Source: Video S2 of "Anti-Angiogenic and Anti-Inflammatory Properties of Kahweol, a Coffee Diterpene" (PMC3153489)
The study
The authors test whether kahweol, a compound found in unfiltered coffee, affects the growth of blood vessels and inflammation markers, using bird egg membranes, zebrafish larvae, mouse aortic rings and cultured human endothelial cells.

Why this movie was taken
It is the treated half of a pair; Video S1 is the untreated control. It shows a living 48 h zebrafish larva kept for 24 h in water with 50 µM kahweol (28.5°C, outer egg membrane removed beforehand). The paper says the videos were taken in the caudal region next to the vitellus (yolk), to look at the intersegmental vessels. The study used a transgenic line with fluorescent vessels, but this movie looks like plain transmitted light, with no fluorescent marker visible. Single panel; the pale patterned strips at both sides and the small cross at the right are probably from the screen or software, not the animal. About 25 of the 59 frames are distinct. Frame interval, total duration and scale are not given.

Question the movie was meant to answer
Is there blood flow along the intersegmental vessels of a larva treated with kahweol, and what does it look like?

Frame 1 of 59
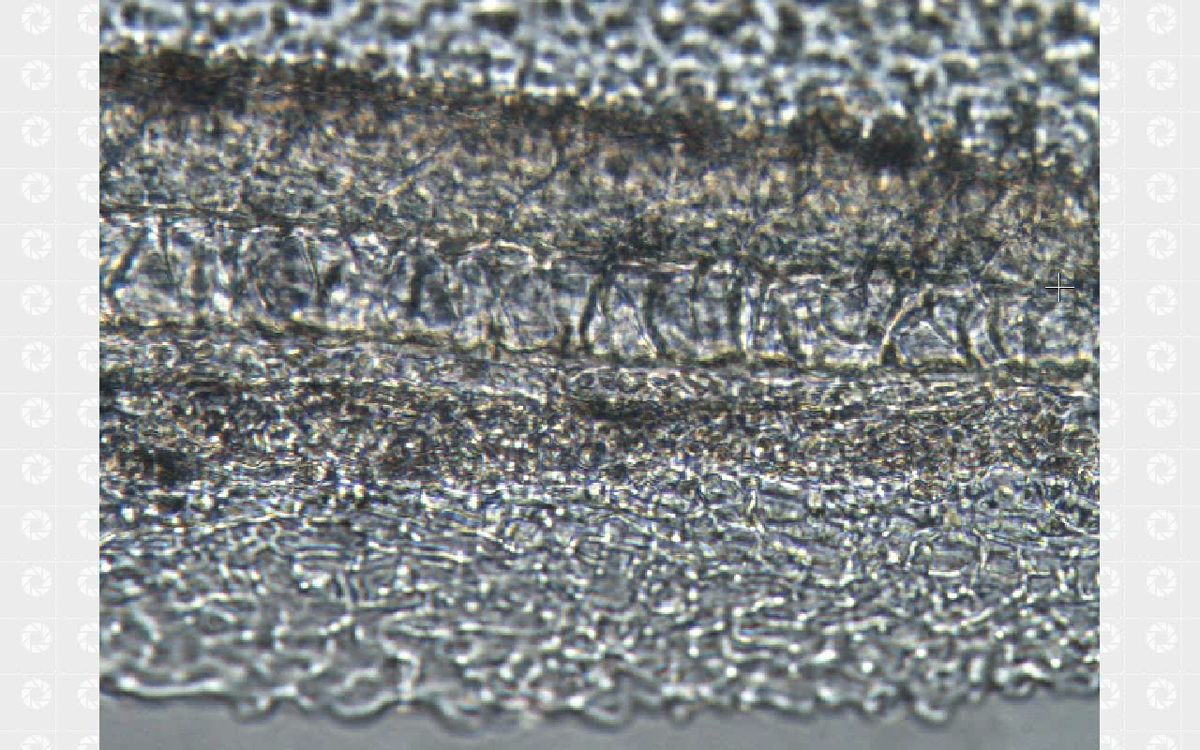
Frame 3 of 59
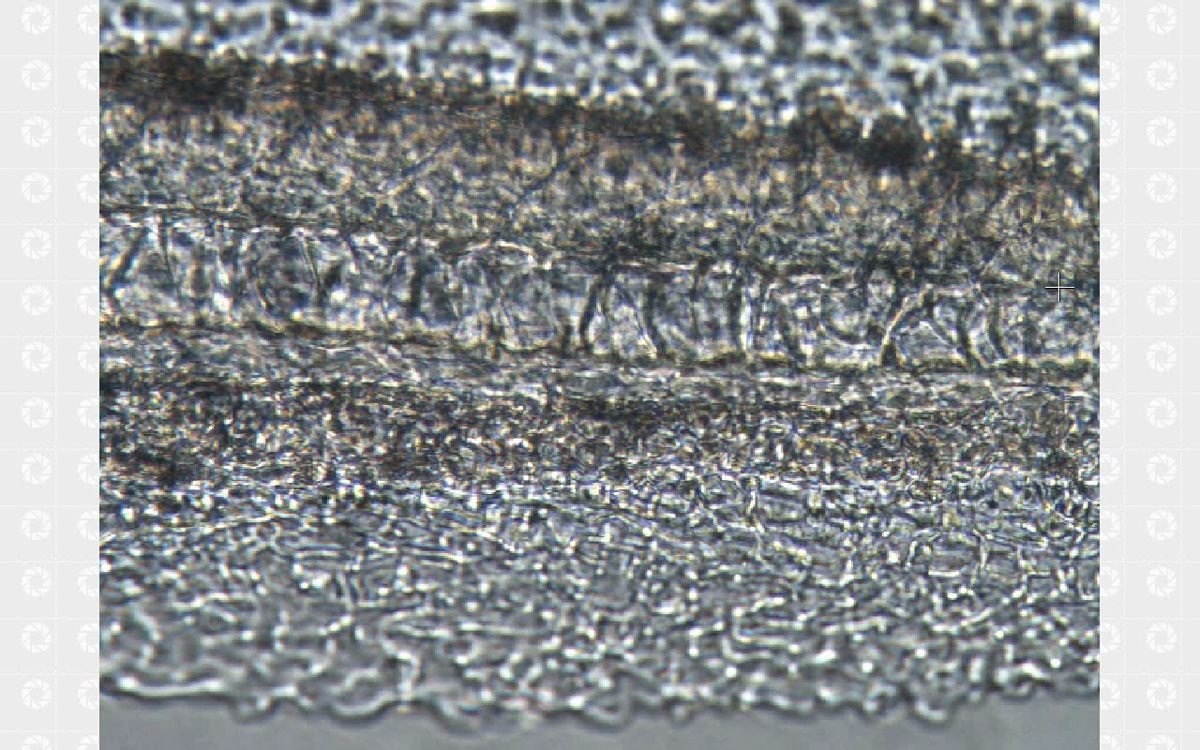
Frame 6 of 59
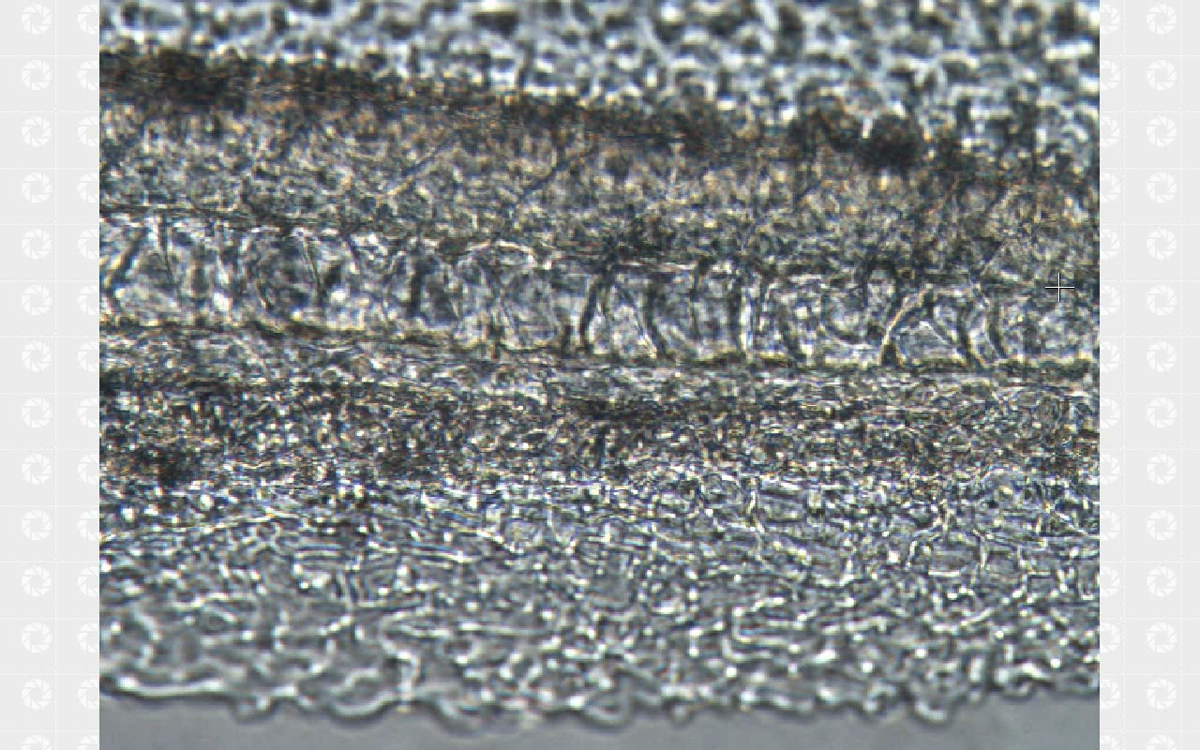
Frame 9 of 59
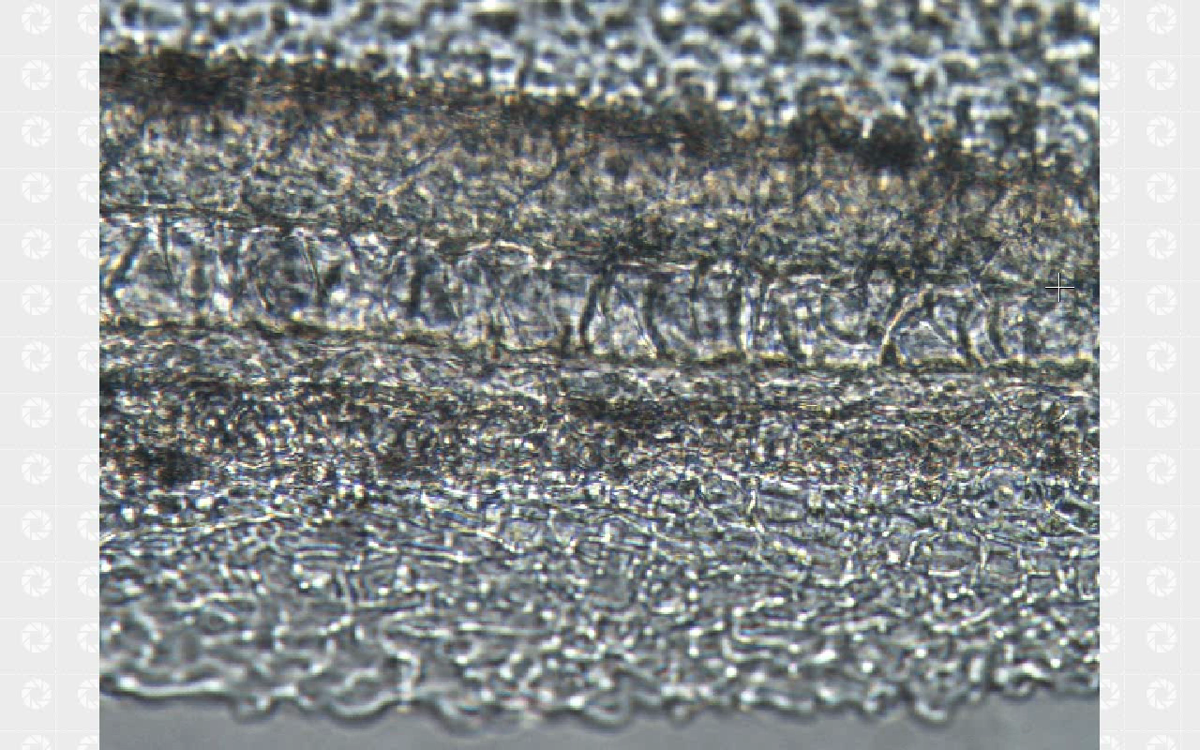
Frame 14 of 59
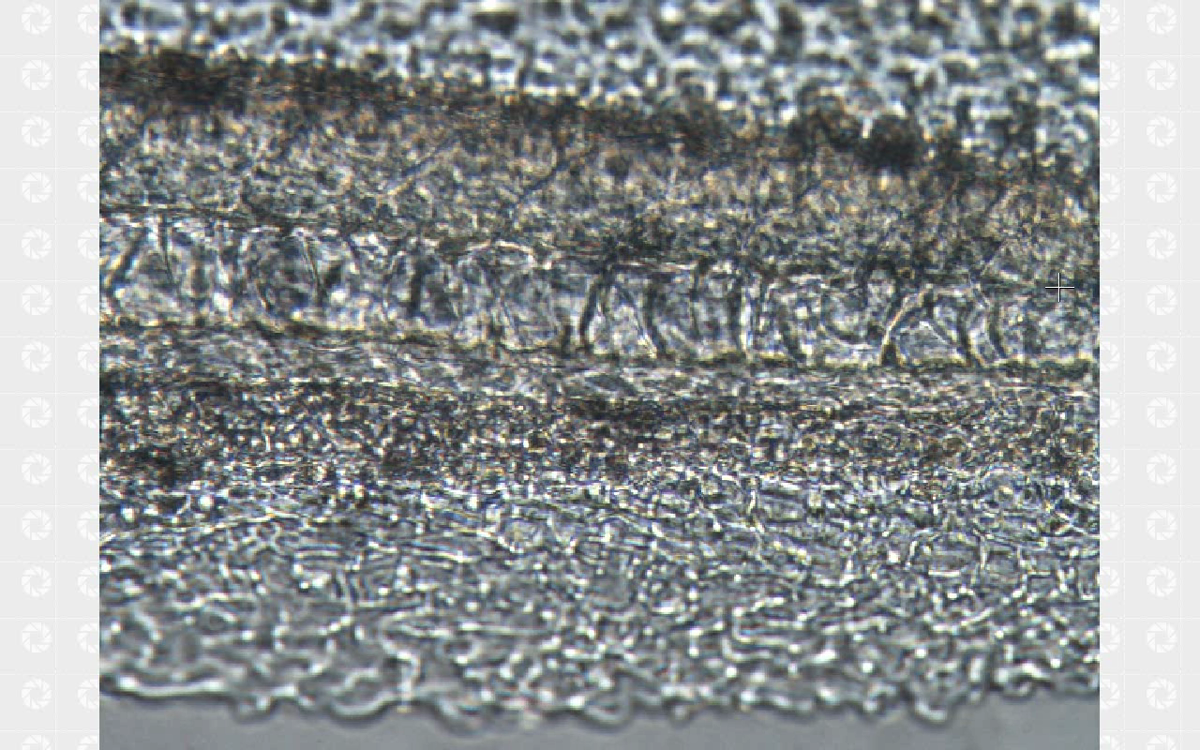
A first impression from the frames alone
Selective loss of detectable blood-cell flow: arterial side branches and dorsal vessels are silent while the venous side loops stay active. The contents of both trunk vessels and of narrow ventral loops change throughout the movie, while no path across the somites and no dorsal longitudinal vessel shows moving cells. According to the summary, the control does show such flow. The loss is therefore selective by territory. Small vessels as such can still be detected and can still carry cells. In zebrafish, intersegmental sprouts first arise from the aorta and most have formed by 48 h, so treatment from 48 h would be more likely to close, narrow or regress existing vessels, or disconnect them at the dorsal anastomosis, than to block their first sprouting. That last step is inference; the endothelium cannot be seen here.

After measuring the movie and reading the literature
Treated fish tail: deep vessels flow, side branches silent
In one coffee-compound-treated zebrafish, blood streams through the main tail artery, the vein and its lower loops while none is seen crossing the muscle blocks or along the back, but why is untested: the fish does not match its single control in pigment or vein layout, so vessels that never opened or late development are at least as likely as loss of open vessels.

The cause of this pattern is untested: there is one treated larva, one control, no view of endothelium or plasma, no earlier time point and no control matched for stage and tail level.

What is seen is clear. In 23 distinct images of the treated tail, the presumed aorta, caudal vein and loops enclosing three large tissue islands carry moving cells. In the control, 7 of 7 intersegmental vessels are visible at four heights; in the treated larva, 0 columns are: its seven faint peaks never repeat between heights. Active area above the aorta is 0.22% against 17.7%, and treated somites change no more than empty fin. Blurring the control by 3-6 px leaves its vessels visible, and the treated image is no less sharp. The observation stands for 1 of 1 larva. A limit: the weakest control vessel drops to background in two intervals, so rare perfusion could escape.

The paper already reports absent intersegmental flow. The passages read do not mention that axial and ventral-loop flow persists, which argues against a stopped circulation.

The reader's interpretation is partly supported. 'Arterial' is too narrow, since the aorta flows; the contrast is dorsal versus axial and ventral. Closure of existing vessels assumes dosing from 48 h. The general protocol fits that, but the video sentence, '48 h larvae after 24 h of treatment', can mean dosing from 24 h, as these vessels open.

The pair is also mismatched. Very dark pigment covers 0.5% of the treated field and 11.2% of the control. In pigment-free pixels, flow is strongest 40-60 px below the treated aorta but 110-150 px below the control aorta. My earlier gap figure, 18 versus 84.5 px, was inflated by pigment: clear control columns give medians of 33-57 px, from only 4-18 columns, and I withdraw it. A venous channel close under the aorta, with loops, resembles normal embryos near 28-36 hpf. That the treated fish is younger or delayed is inference; strain, pigment blocker or a more posterior field would also serve.

Fig 2C, the only zebrafish figure, shows treated larvae with intersegmental vessels, thin and interrupted posteriorly. That speaks for narrowing or regression, which I leave at 25%; failure to open or connect, with or without delay, gets 50%.

The nearest outside paper opened, on compound X8, describes intersegmental and dorsal circulatory defects with reduced plexus loops. What remains new is flow persisting in the loops of one larva: a new case of a known kind, useful mainly as a caution.

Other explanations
(1) Reader's version, open ISVs closed, narrowed, regressed or disconnected: about 25%. For: Fig 2C shows narrower, interrupted posterior ISVs at 75 µM; the general protocol adds drug after chorion removal at about 48 h. Against: no earlier time point, no endothelium, immature-looking tail. (2) More posterior field, where ISVs open later: about 12%. For: body tapers across the field (by eye). Not tested: somite spacing could not be read in the treated fish. (3) Plasma-only or rarely perfused ISVs: about 10%; transmitted light and 23 images cannot exclude it. (4) Defocus: about 3%; blur and sharpness tests argue against. The label 'arterial side branches' is too narrow: the aorta flows and mature ISVs include veins (established knowledge), so the seen contrast is dorsal versus axial/ventral.

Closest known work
Nearest: PMC3153489 (source, opened in passages) reports the ISV silence itself. Nearest outside: PMC9316178 (opened, passages), compound X8: about 93% of larvae have slow/no axial flow and/or ISV-DLAV circulatory defects at 60 hpf, VEGFR2-linked; same ISV-DLAV defect, but plexus loops are reduced there and carry blood here. What is left as new: only that axial and ventral-loop flow persists in the one treated larva, with an early-looking vein layout. Others: PMC5378338 (opened): dorsal caudal plexus fails to remodel under low flow while ISVs form normally; similar vein layout, opposite ISV result. PMC8318303 (opened, passages): loops remodel to one caudal vein by 60 hpf. PMC8977097 (opened, passages): DLAV lumenised by 48 hpf, gaps under low flow, genetic. PMC2448381 (opened, passages): axial and intersegmental vessels differ in VEGF-A need. PMC10819238 (opened, passages): developmental delay named as a confound in ISV screening. PMC9251365 (opened, passages): maps flow in ISVs from 2 dpf, untreated. PMC7518251 (abstract only): converse, plexus lost and arterial sprouts spared. PMC6747192 (opened, passages): review repeating the kahweol larval result.

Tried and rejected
Duplicate frames removed: pattern unchanged. Defocus: rejected by blurring the control. Dorsal flicker as hidden ISVs: rejected, no peak repeats between heights. Aorta-vein gap as stage marker: withdrawn as a number after the pigment check; the clear-pixel depth profile is kept. Flow direction/speed: failed. Somite spacing to match tail level: boundaries not readable in the treated fish. Ponatinib paper (PMC6112840) opened for flow data: no useful passage. One search for a second zebrafish-kahweol study found none among its hits.

